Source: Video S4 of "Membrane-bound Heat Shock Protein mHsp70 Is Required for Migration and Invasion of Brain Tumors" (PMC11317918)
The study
The authors examine the chaperone Hsp70 on the surface of brain tumor cells. They culture primary glioblastoma cells from patients' surgical samples on different matrices (poly-L-lysine, Matrigel, fibronectin), with or without the Hsp70 inhibitors PES or JG98, and measure cell motility by automated tracking of nuclei.

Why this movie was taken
It is an untreated control well of the patient-derived line TMS on poly-L-lysine (label "TMS_contr_PL_3"). The culture contains a spheroid. Blue is Hoechst 33342, which stains DNA and marks nuclei; no Hsp70 label is described for this recording. The grey image appears to be transmitted light, though the paper does not name the mode for this system. Single panel, one field of view, 20x objective, 37°C and 5% CO2. One frame about every 15 min; the printed clock (h:min:s) runs from 0:00:00 to 23:45:07 over 96 frames. Scale bar 100 µm.

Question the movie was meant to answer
How do the cells of an untreated spheroid culture behave on this matrix over about a day, and do their positions change relative to the spheroid?

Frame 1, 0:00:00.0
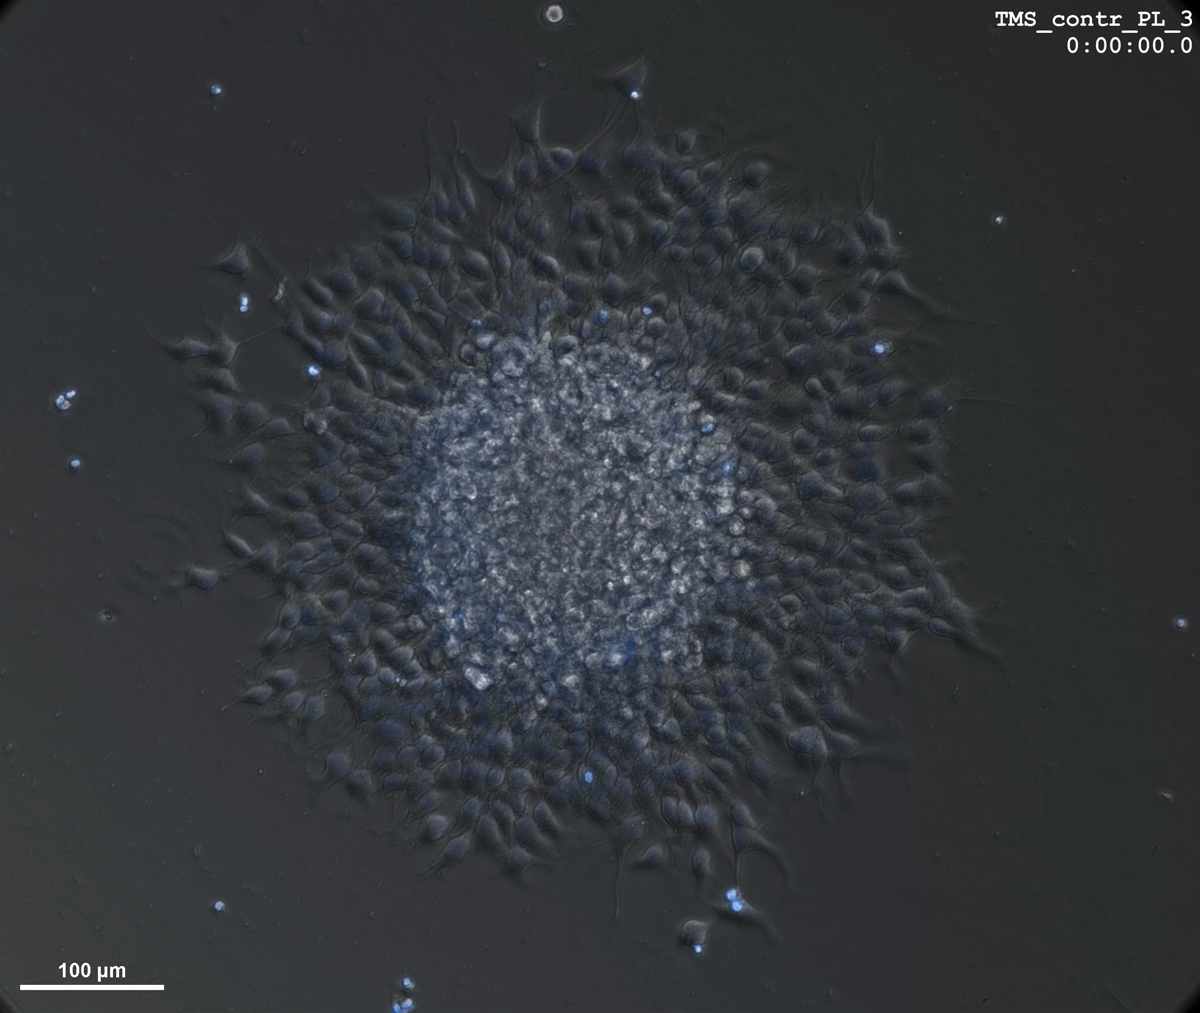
A patient-derived glioblastoma spheroid has settled on poly-L-lysine and is already spreading into a two-dimensional colony. A multilayered core about 250 µm across, where stacked cells scatter light and blur individual nuclei, is ringed by a sheet of flattened cells that brings the colony to roughly 550 µm. Cell-cell adhesion holds such a core together, while adhesion to the substrate and actin-driven protrusion draw cells out of it. Poly-L-lysine binds the negatively charged cell surface electrostatically rather than as a specific integrin ligand, so sustained traction probably also depends on matrix that serum or the cells supply.

The ring is tightly packed near the core and looser outside. Rim cells are spindle-shaped or polygonal and extend thin processes onto bare substrate, as expected where neighbours do not block protrusion. This arrangement suggests earlier outward migration, though division within the ring could have contributed; a single frame cannot separate them.

Hoechst labels most attached nuclei weakly and the core's centre less than its margin, so the dye has probably not yet penetrated the stack. Scattered small, intense spots, many away from the colony, are probably condensed nuclei of dead cells. With Hsp70 uninhibited, the movie will test whether cells keep leaving the core, stay put, or return to it, giving the baseline for inhibitor-treated wells.

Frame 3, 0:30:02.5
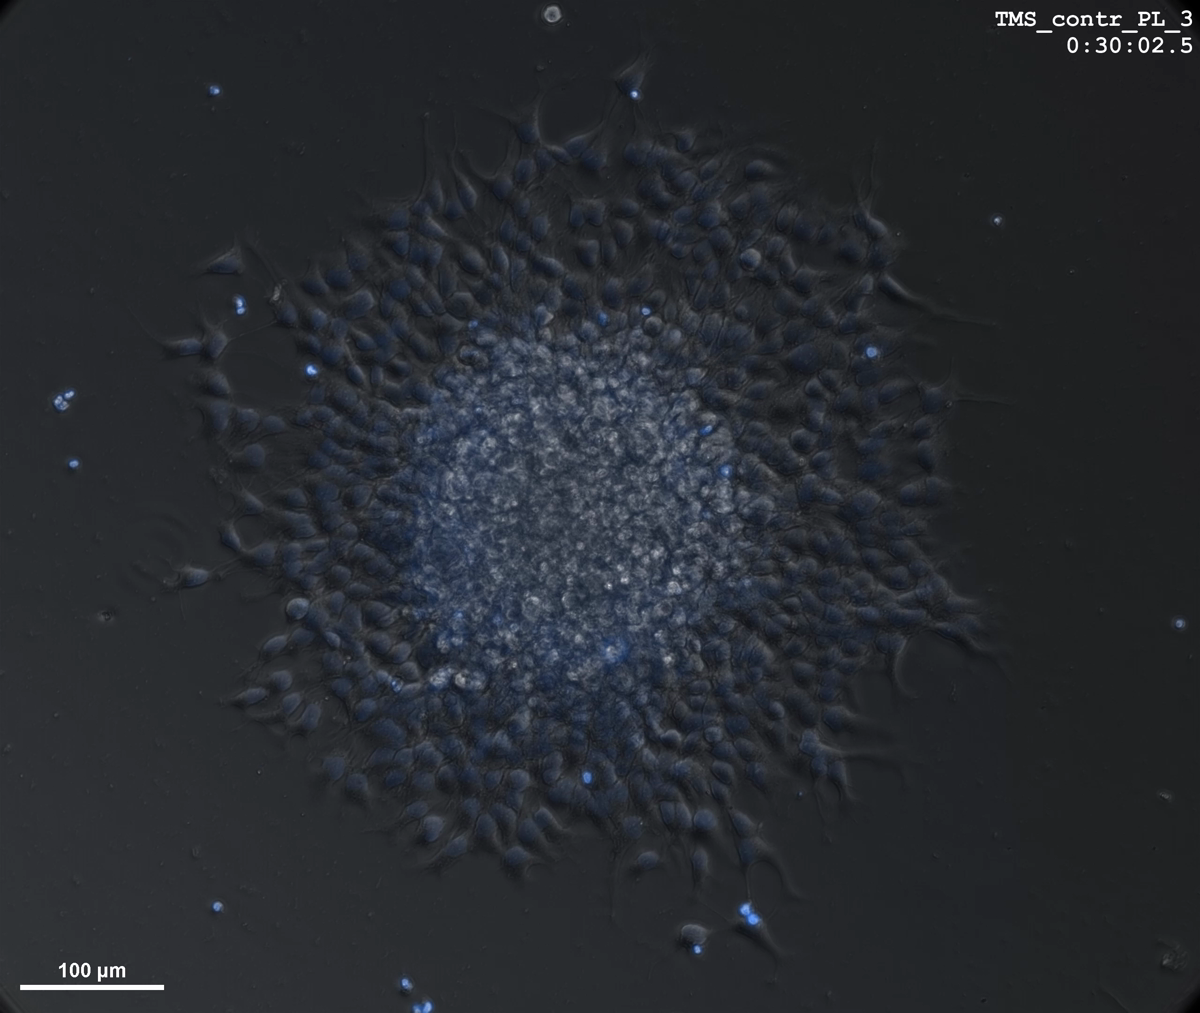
The ring cells are remodelling and moving locally, but half an hour is too short for net dispersal: the core and the overall colony outline keep nearly the same extent. At the lower rim, a long-processed cell and the paired condensed nuclei on it shift about 14 µm away from the colony. The pair is probably debris stuck to the cell and carried along, so bright Hoechst spots need not report motility of their own. Another condensed spot, in the ring opposite the spindle cells at the left, moves a few micrometres toward the core, so local movement is not uniformly outward.

Elsewhere rim cells lengthen or reshape processes over open substrate, consistent with actin-driven probing and traction. In the ring at the lower left, one cell becomes round and sharply outlined within the last 15 minutes. It may be entering mitosis, but chromosomes are not resolved, and detachment or early death could look similar. The core's altered texture is partly a focus change and cannot establish cell rearrangement.

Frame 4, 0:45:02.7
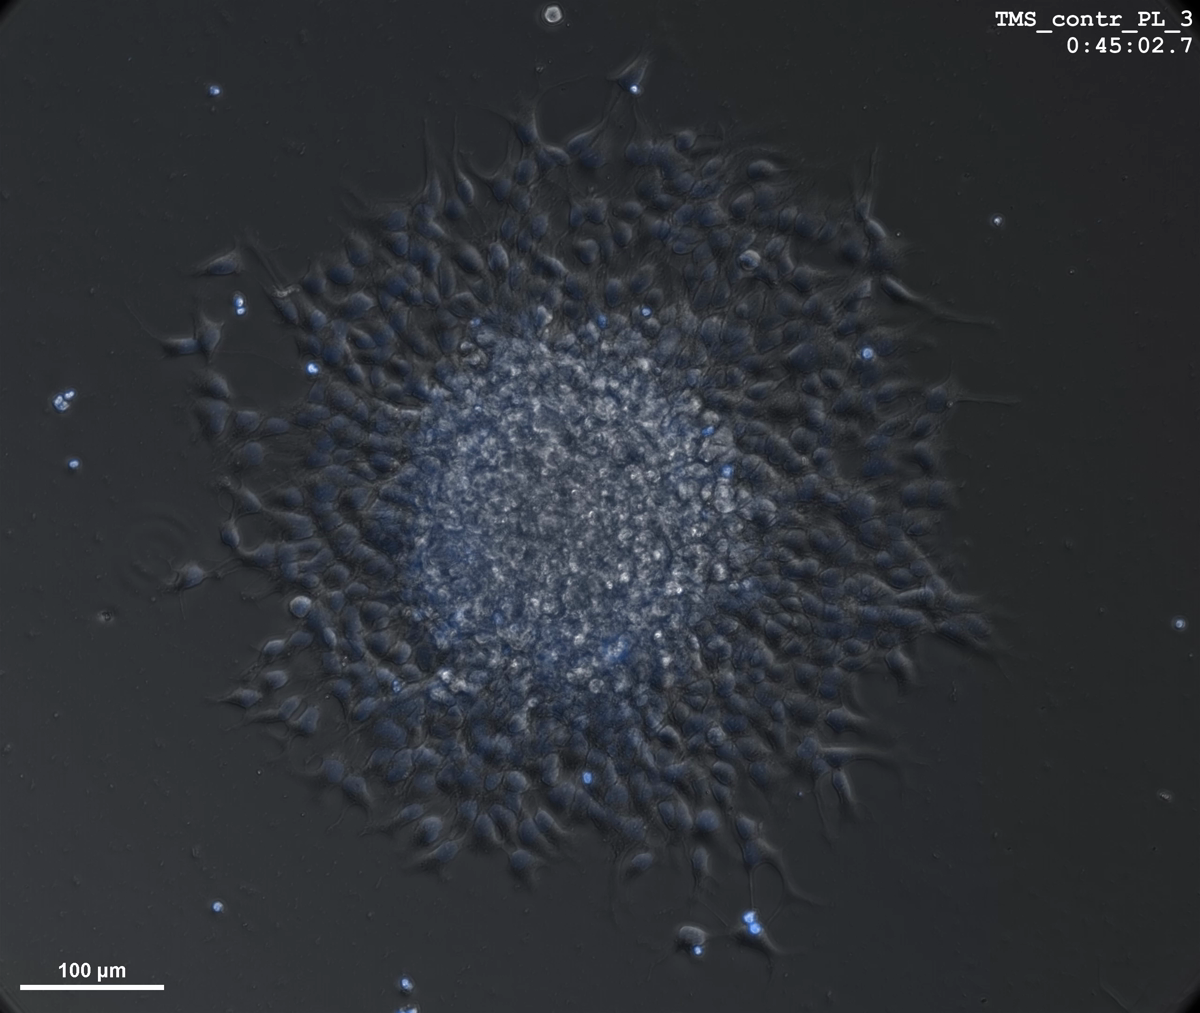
The colony is still in local exploratory migration: individual rim cells edge outward while core and ring keep their extent. The long-processed cell at the lower rim carries its paired condensed nuclei another 6 µm or so outward, a slower step than before. A neighbouring rim cell's trailing process now reaches further over bare substrate, and the cell at the colony's top moves about 4 µm outward while thin processes still link it to the ring. Such tethers probably reflect persistent adhesion, so these cells may be stretching rather than escaping.

The condensed spot on the opposite side of the ring again drifts 2–3 µm toward the core, probably carried by moving cells beneath it.

The rounded cell at the lower left remains spherical without dividing or detaching. That is compatible with mitosis, but Hoechst still shows no chromosome arrangement that would settle it. The core's changed granularity again partly reflects focus, so it does not show cells leaving or entering.

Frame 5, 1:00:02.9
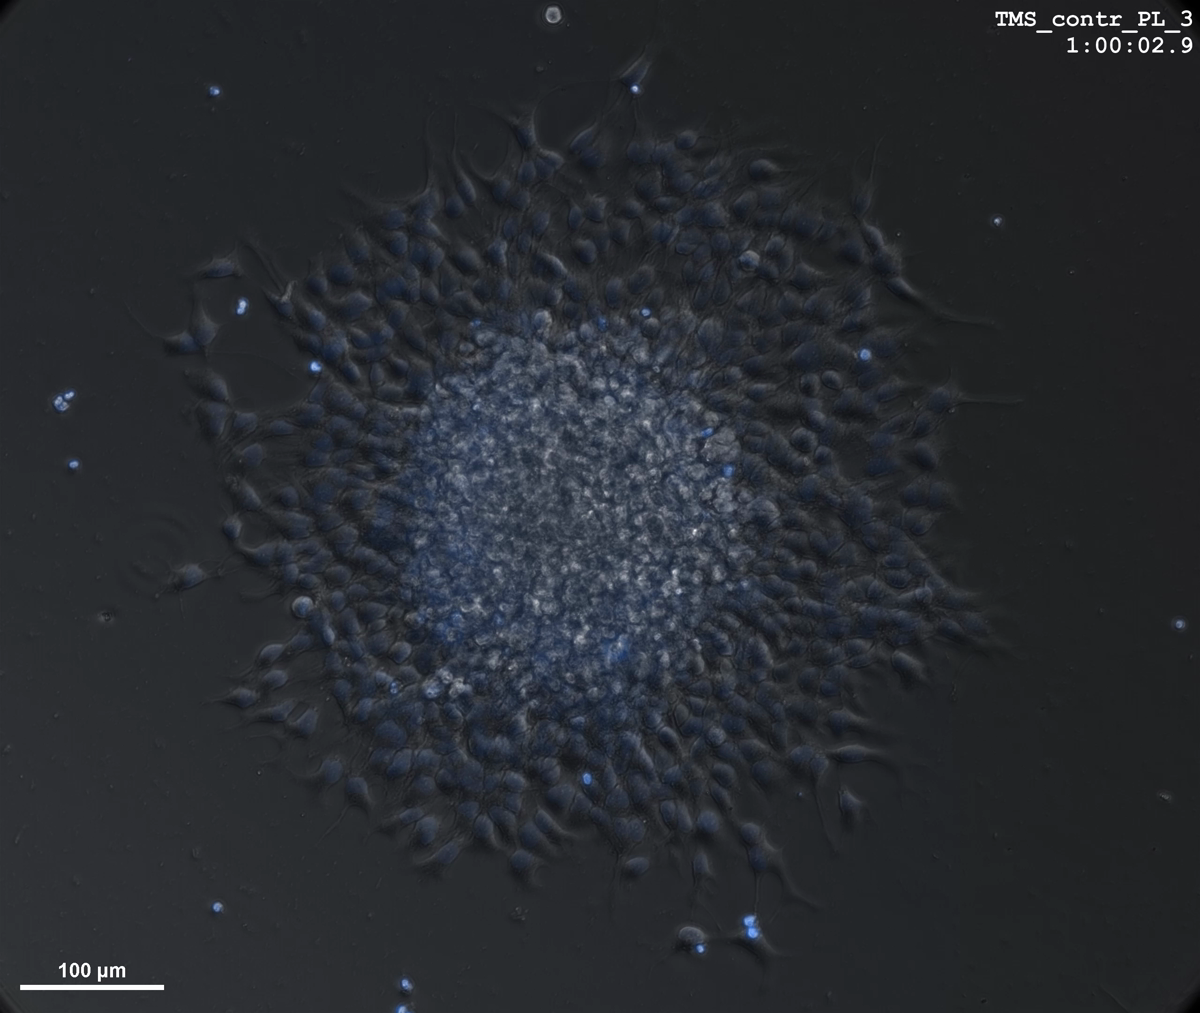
The colony is still reshuffling in place, with cells moving intermittently rather than streaming outward. The long-processed cell at the lower rim has nearly stalled: its paired condensed nuclei move only about 2–3 µm, and the tethered cell at the top hardly advances. Meanwhile, a spindle-shaped cell at the lower right rim moves roughly 10–15 µm outward onto open substrate, leaving a long process along its path. Such staggered steps fit cycles of protrusion, adhesion and rear release that each cell runs on its own timing. Condensed spots on both the left and right sides of the ring drift about 2–3 µm toward the core, so local motion remains mixed.

In the ring to the right of the core, two cells now look rounder and more sharply outlined, possibly entering mitosis, although focus also shifted and Hoechst resolves no chromosomes. The earlier rounded cell remains spherical and undivided after at least 30 minutes, which is still compatible with mitosis. The core keeps its extent, giving no evidence of net emptying or return.

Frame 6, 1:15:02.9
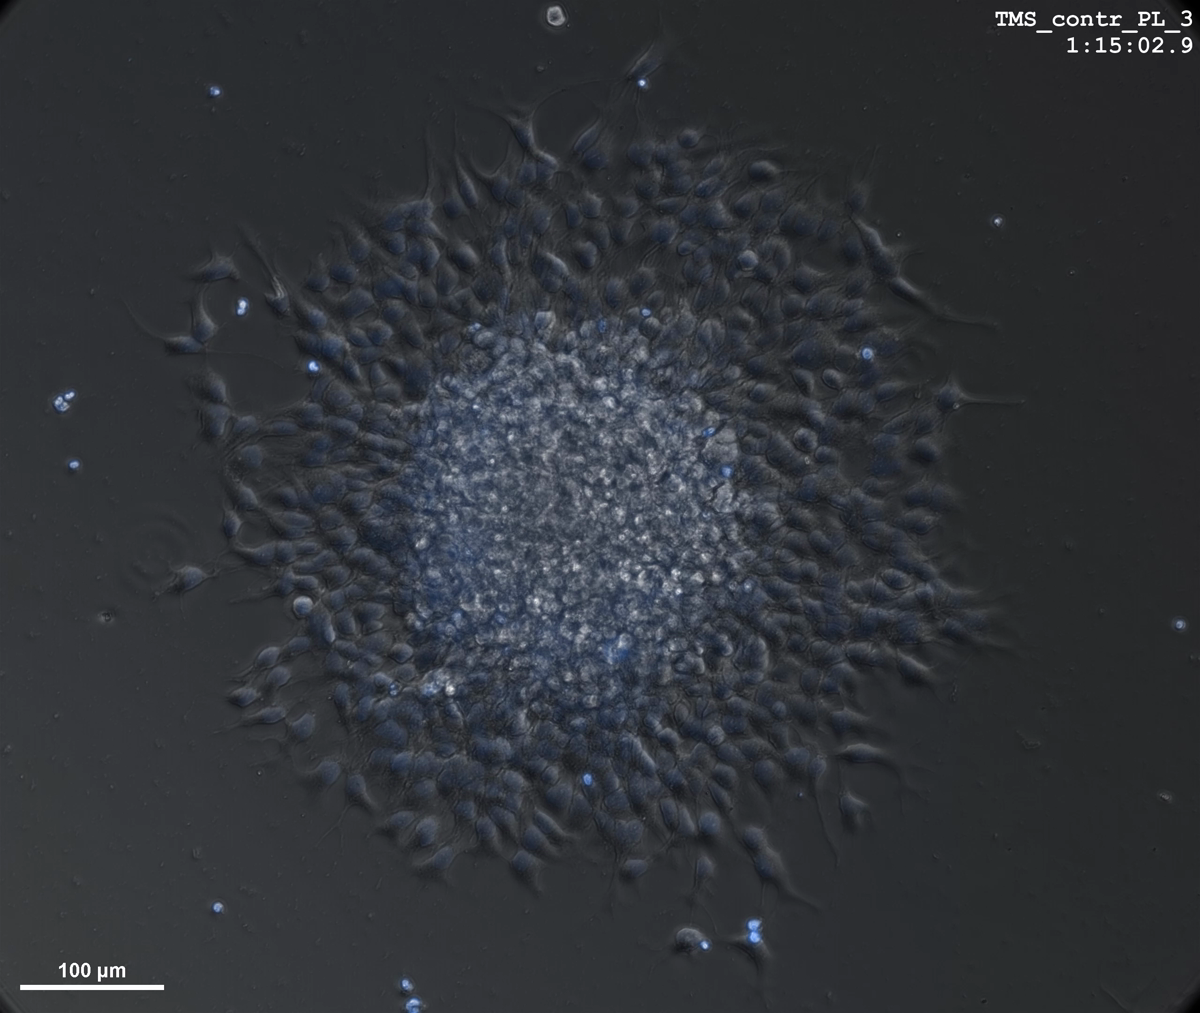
The colony is still reshuffling locally, with core and ring keeping their extent. Activity has shifted among rim cells: the tethered cell at the top, nearly still before, advances its condensed spot about 6 µm outward, while the paired nuclei on the long-processed cell at the lower rim move about 4 µm. The spindle cell at the lower right, quick last time, now gains only about 5 µm. This supports independently timed, stop-and-go migration, probably as each cell's adhesions form and release.

The condensed spots in the left and right ring each move back about 2 µm, away from the core. Their earlier inward drift therefore looks like jostling or jitter rather than directed return.

The rounded cell at the lower left remains undivided after at least 45 minutes, so mitosis, delayed mitosis and loss of adhesion all remain possible. Core cells appear crisper mainly because focus changed, so internal rearrangement cannot be inferred.

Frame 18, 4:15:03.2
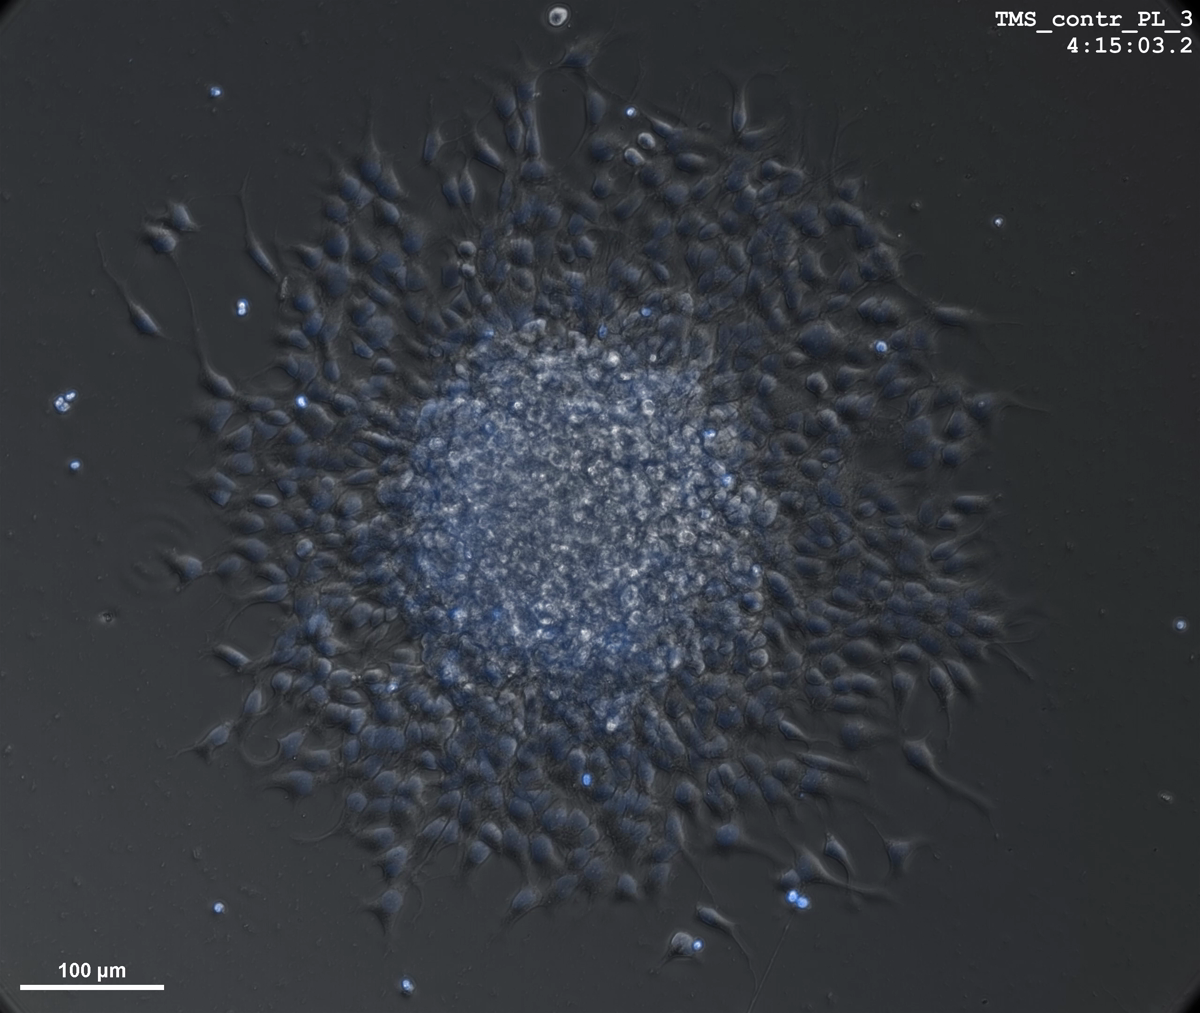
The colony is now spreading measurably outward as ring cells separate and move onto open substrate, while the core keeps nearly the same extent. Pairs and single cells have moved out tens of micrometres at the upper left, lower left and lower right rim, some still trailing long processes. Contact with neighbours probably biases protrusion outward, but individual paths vary: the top rim cell travels sideways along the edge.

Cells in the ring are also dividing. The round lower-left cell splits into two refractile daughters at 1:30, about an hour after it rounded, and they flatten among their neighbours by 2:00. A round cell above and to the right of the core divides at the same time, and two to the right of the core follow at 2:15. A round cell above the core at the left becomes a pair at 3:45. Near the top, one stays round for about an hour before two rounded daughters lie side by side at 4:15. Proliferation therefore adds to spreading, and rounding here was mostly mitotic.

The condensed spots prove to be poor trackers, correcting my use of them earlier: the top spot lags about 20 µm inward as its cell leaves, and the lower pair slides about 38 µm, mostly along the rim.

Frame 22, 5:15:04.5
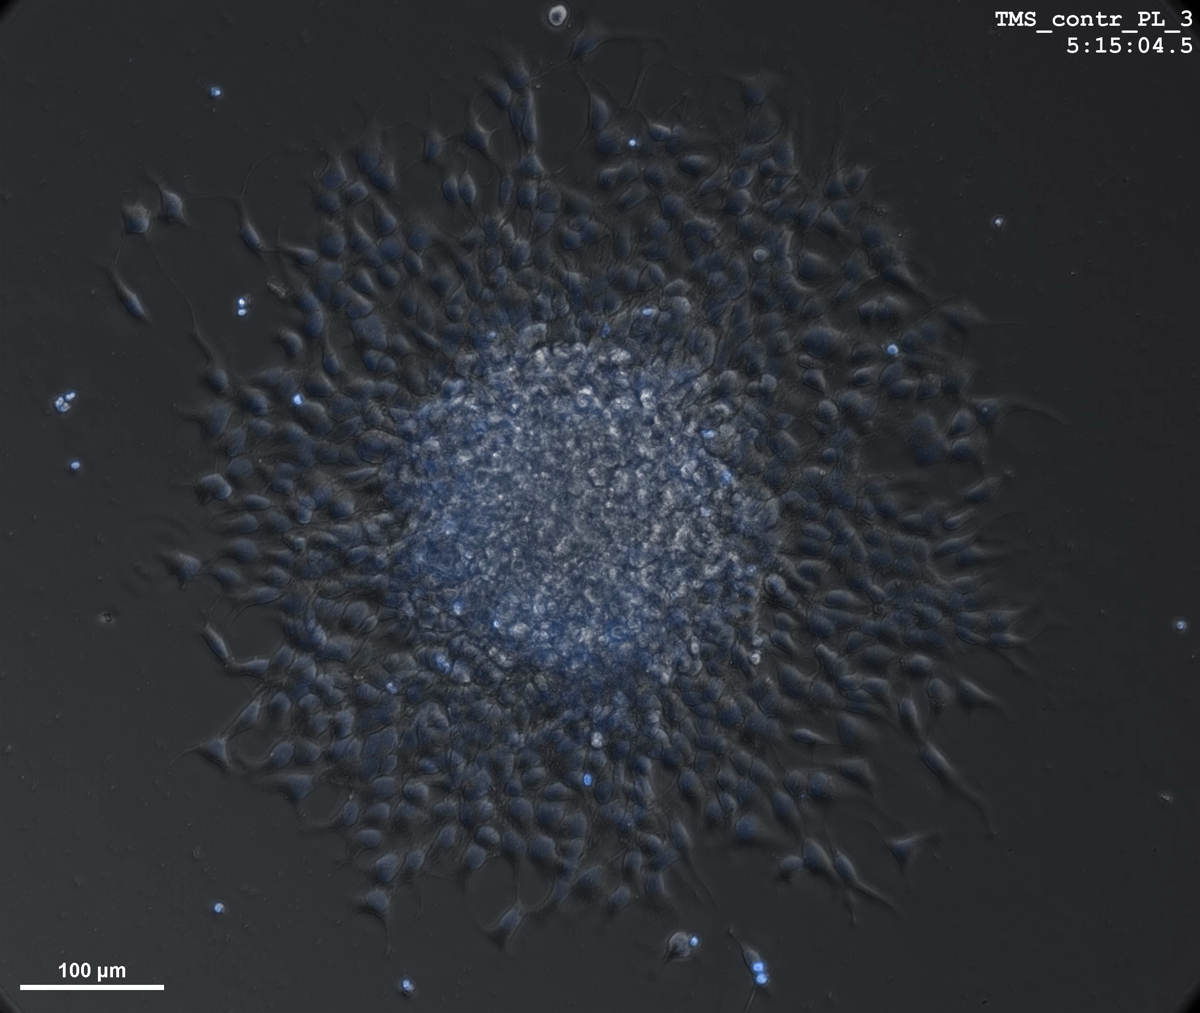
The colony keeps spreading, mainly through individual rim cells stepping outward while the core stays about the same size. At the lower rim, a spindle cell advances roughly 35–40 µm onto open substrate. The paired condensed nuclei jump nearly 50 µm in the last 15 minutes and end up on this cell. It probably snagged or pulled them across, further evidence that such debris follows traction rather than its own motility.

At the upper left, the two escaped cells move further out, one by about 20 µm, and draw apart. The spindle cell behind them moves toward them, and long processes now link the group to one another and to the ring. Detachment from the sheet therefore need not end cell contact.

Both daughter pairs in the ring lose their sharp outlines and blend into the flattened sheet as they respread. In the left ring, a cell round for about two hours divides at 4:45, its daughters bright and compact before they too flatten. Below the core, a clump at its margin thins to one round, refractile cell; its neighbours may have flattened into the ring, but a focus shift makes this uncertain.

